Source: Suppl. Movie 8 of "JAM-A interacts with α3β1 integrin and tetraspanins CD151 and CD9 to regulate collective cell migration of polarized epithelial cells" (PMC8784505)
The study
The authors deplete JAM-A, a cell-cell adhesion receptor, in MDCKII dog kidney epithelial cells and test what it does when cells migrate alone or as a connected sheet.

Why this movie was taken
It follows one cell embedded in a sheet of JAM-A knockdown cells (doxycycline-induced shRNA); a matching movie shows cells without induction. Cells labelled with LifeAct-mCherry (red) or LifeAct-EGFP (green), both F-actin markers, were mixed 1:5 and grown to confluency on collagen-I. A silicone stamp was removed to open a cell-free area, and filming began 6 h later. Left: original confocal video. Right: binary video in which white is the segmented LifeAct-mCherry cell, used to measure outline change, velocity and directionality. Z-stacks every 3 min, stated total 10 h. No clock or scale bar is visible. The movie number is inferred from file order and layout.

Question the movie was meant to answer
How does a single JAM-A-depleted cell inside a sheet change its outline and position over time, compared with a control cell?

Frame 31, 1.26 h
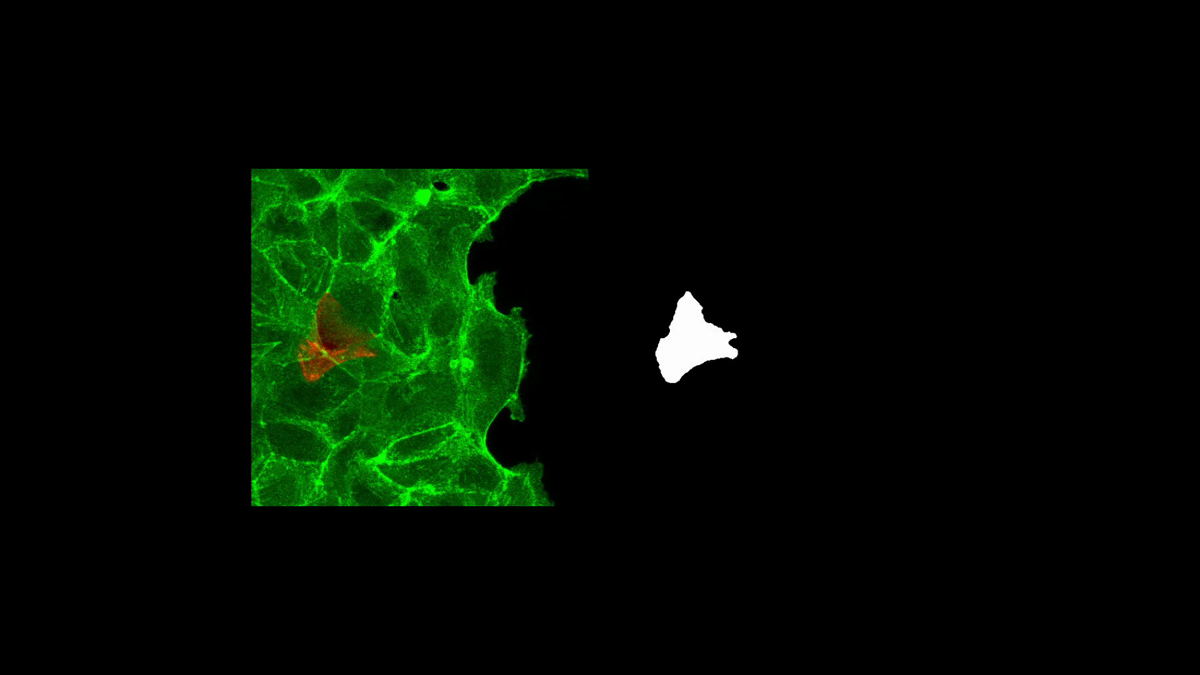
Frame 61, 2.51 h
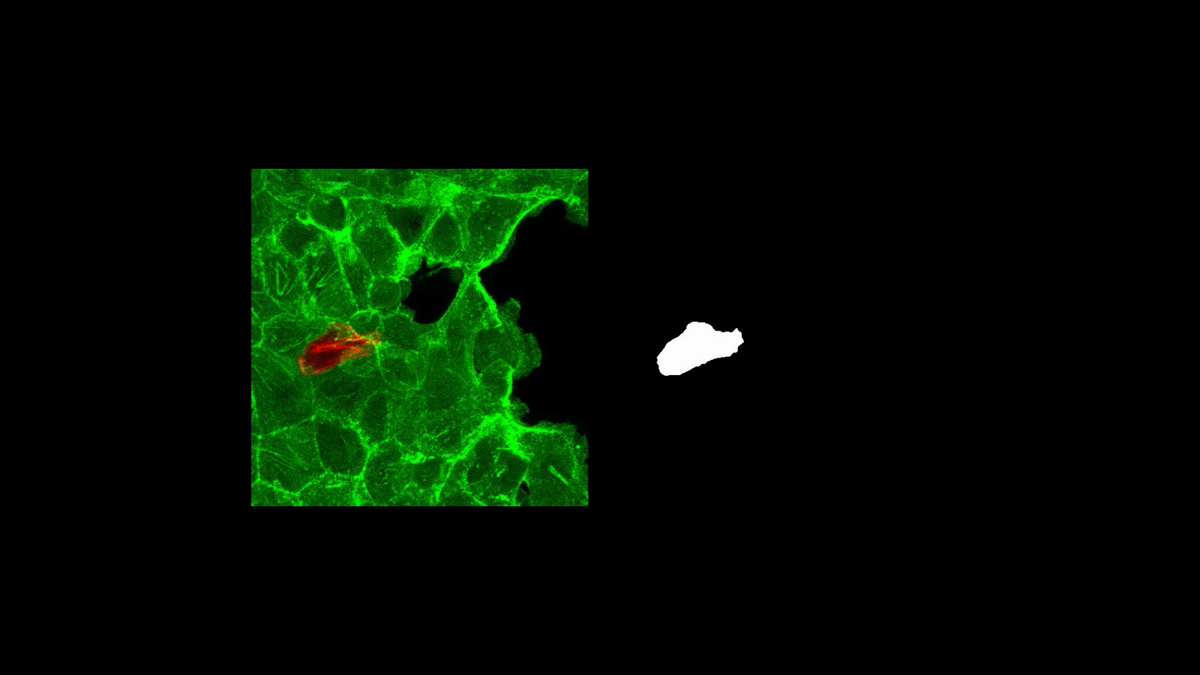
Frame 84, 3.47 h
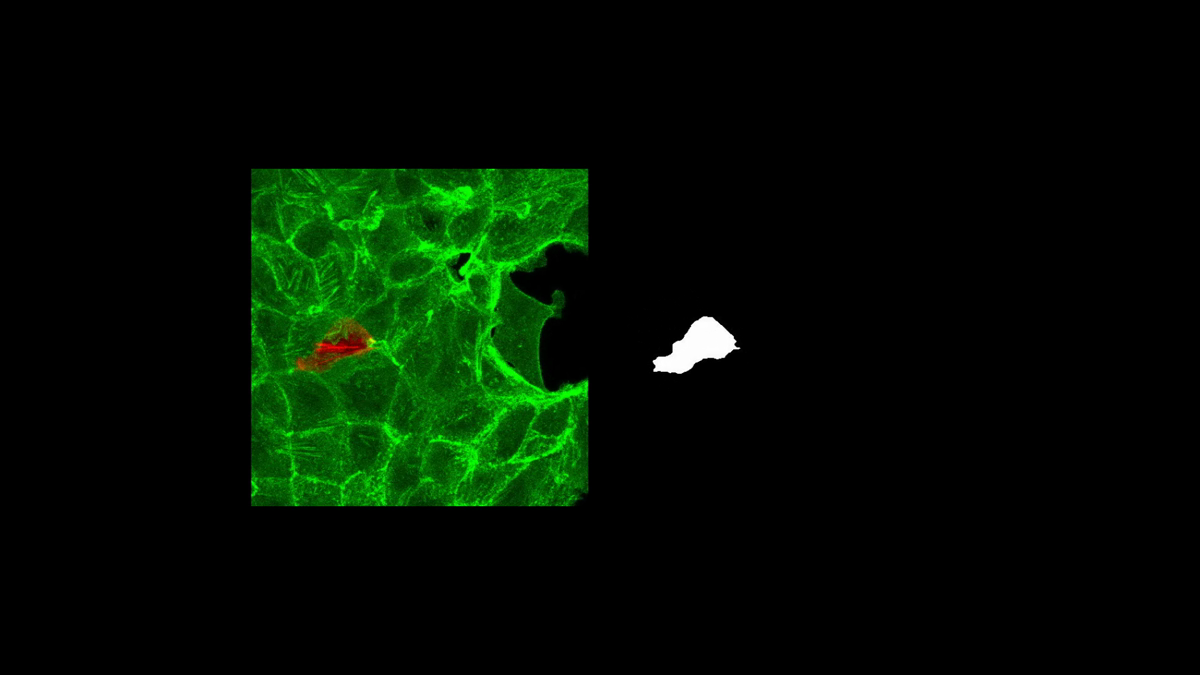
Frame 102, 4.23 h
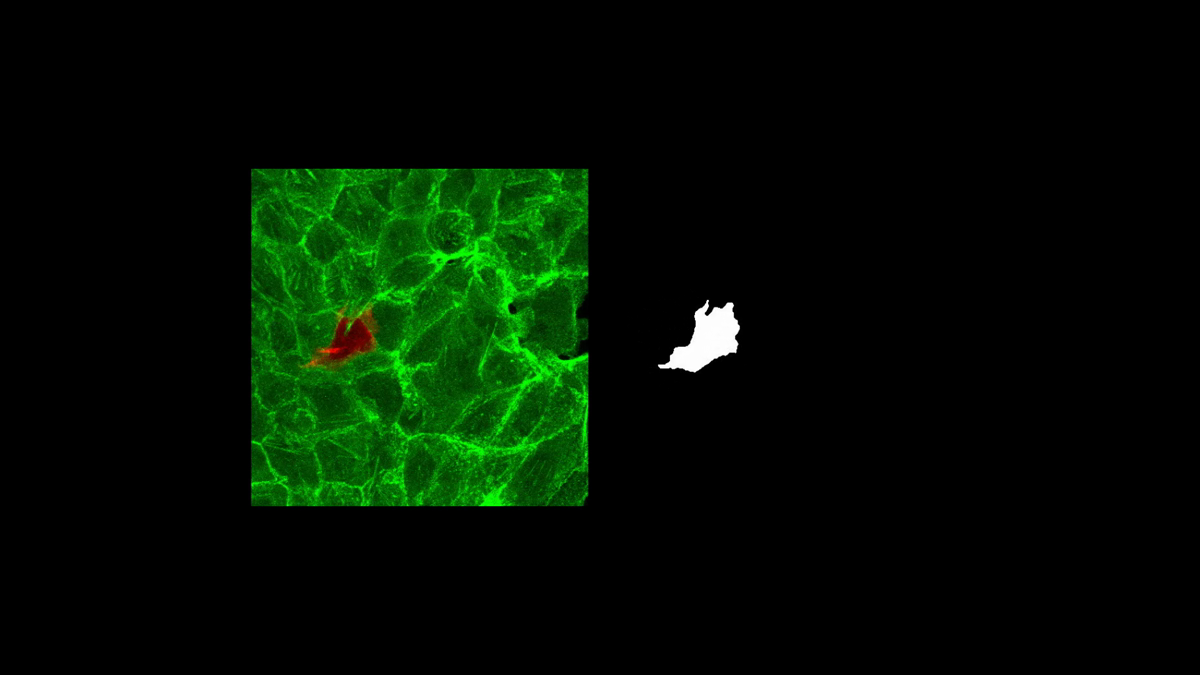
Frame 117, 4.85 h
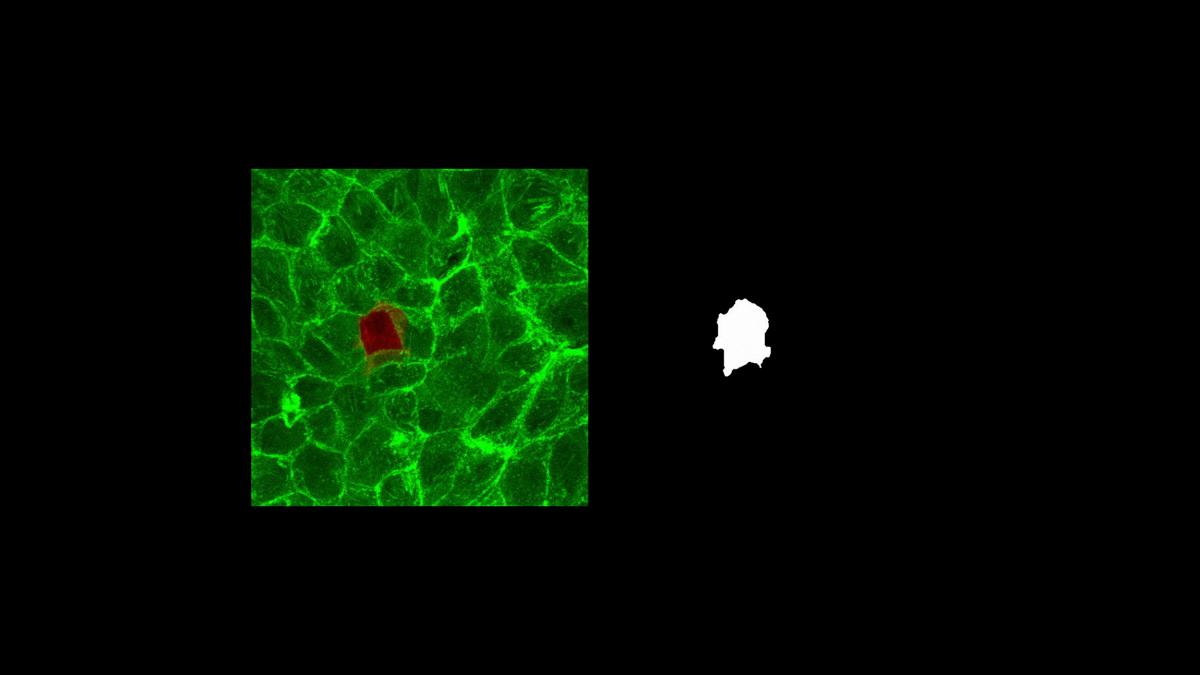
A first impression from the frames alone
A cell inside a moving sheet stays pinned at both ends for about three labelled hours while neighbours pass it, then catches up in one burst. Seen: from about 1.3 to 4.2 h the rear corner returns to almost the same place and the forward tip stays within a small fraction of the cell length, although the outline changes from three-pointed to oval to tailed. Neighbours move toward the gap by part of a cell width. Between 4.23 and 4.64 h the cell regains much of the lost ground. Established: embedded cells are driven by their own traction and by junctional pulling. Inference: because the rear stays put relative to the field, it was probably held by the collagen, and junctions to passing neighbours must have slipped or remodelled. Stick-slip motion inside a cohesive sheet would be missed by averaged velocity or directionality.

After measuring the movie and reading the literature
One cell stalls while some neighbours slide past
In one movie, one cell inside a moving kidney-cell sheet stood still and shrank in outline for about two hours while cells on one side slid past, then pushed out a new protrusion, pulled in its tail and made up part of the distance; three other cells that could be tested fairly did not show this.

First, the limits. The full pattern was seen in one cell. The tests its mechanism needs (adhesion, traction and junction markers) cannot be run on these files, and the comparison with other movies went against it: 0 of 3 cells that could be tested fairly lagged by more than about 10 px over 132 min. A fourth movie was uninformative because its tissue hardly moved.

A cell inside a spreading epithelium is expected to move with the sheet. The first reader saw one cell stay put while neighbours passed, then jump. This is there, with corrections. The file repeats every third frame, so it holds 160 time points, about 8 h at 3 min. The stall, frames 31-97, lasts about 2.2 h. The cell's centre moves 6 px, its rear corner stays at x=292-299, and its front wanders over 16 px without net advance. Surrounding tissue advances 28-56 px, and picture-checked points in cells below advance 41-85 px. Fixed features up-left in the same frames rule out a stage shift.

Not all neighbours pass. The patch up-left moves only 5-25 px, so the cell sits between a slow patch and a faster stream. Its outline shrinks by over 40%, but total red signal also falls, so focus or overlap may contribute.

The restart begins at the front. At frames 97-100 a protrusion appears up and right; the tail stays until frame 102, then shortens, mostly at frames 111-112. The centre moves 38 px in 30 min. This recovers about two thirds of the lag against the ring mean, but only 19 of about 50 px against the stream below. In this cell, loss of a rear anchor was therefore not the first visible step. Whether collagen adhesions held the tail, and how junctions gave way, is untested.

JAM-A loss is not shown to be the cause. The one other fairly tested knockdown cell did not lag; one control cell showed a weaker stop, partial reversal and burst of 22 px in 30 min relative to its neighbours. The knockdown identity of this movie is itself inferred from file order.

The paper's Fig. 3C plots whole-movie means, with lower velocity and directionality after knockdown, and no stalls. The nearest opened paper finds barely moving small cells in ZO1/2-depleted MDCKII sheets. JAM-A depletion raises traction elsewhere, yet the source notes unchanged paxillin adhesions in knockout cells. What remains new is the timed description of a single event.

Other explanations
Not mutually exclusive.
1. Rear held by collagen adhesion whose failure starts the burst (first reader). FOR: tail fixed in the field f31-102. AGAINST: protrusion is visible before the tail moves. Adhesion may still hold the tail. As trigger, 0.15; as a contributing hold, open.
2. Slow up-left patch holds the cell. FOR: those cells moved 5-25 px, about as little as the cell. AGAINST: burst not shared, ring above +7 px. Contributing, 0.3.
3. Squeezing, or the hole ahead. FOR: a hole touches the front tip near f55 and is filled by about f91-97; area falls. AGAINST: the hole had filled before the burst. Contributing, 0.15.
4. JAM-A loss causes it. FOR: lower mean motility in the source, raised traction in PMC7383227. AGAINST: the only other fair knockdown cell did not lag (-10 px; it led by up to 45 px), and a control cell stalls weakly. 0.1.
5. Focus or projection produces the area change. FOR: total red signal falls and returns. AGAINST: it cannot give the neighbour shear or the new upper-right protrusion. 0.2 for the area change only.
6. Stage shift, mask error or duplicated frames produce the stall: under 0.03.

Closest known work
Nearest: PMC8498871 (opened). ZO1/2-depleted MDCKII sheets hold small contractile cells that barely move and slow the layer. Same: a slow, small cell in a tight-junction-perturbed MDCKII sheet. Differs: other gene, lasting subpopulations and jamming, not a reversible stall. 
PMC8784505, the source (opened): same movie; reduced average motility, no stall timing. 
PMC7383227 (opened): JAM-A depletion in MDCK raises stress fibres, focal adhesions and traction; no migration stalls in passages read. 
PMC7314837 (opened): force and motion in cell islands; passages read do not describe single-cell stick-slip. 
PMC8847350 (abstract only): cell-cell and cell-substrate friction. 
What is left as new: only the timed description of this one event, with neighbour shear and protrusion before tail retraction. Searches found no direct match, but they were few and abstract-level; discontinuous crawling is established knowledge.

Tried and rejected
Stage shift: rejected. Mask error: rejected with raw red at two thresholds. Global phase correlation reflects sheet flow, not drift. Flow at holes and free edges gives false tracks, so points were checked on pictures. Absolute dwell (45-183 min, so long dwells are common) rejected as a comparison because whole fields slow and some objects are cell pairs; replaced by neighbour-relative lag. other6 as a negative: withdrawn, its tissue hardly moved. JAM-A specificity: not supported. The ring includes tissue close to the cell that may be dragged with it, so lag may be underestimated. The control's reversal coincides partly with an area increase (2546 to 3222 px, f108-117), so some of it is shape change. Main-movie ring metric covers f1-150 only.

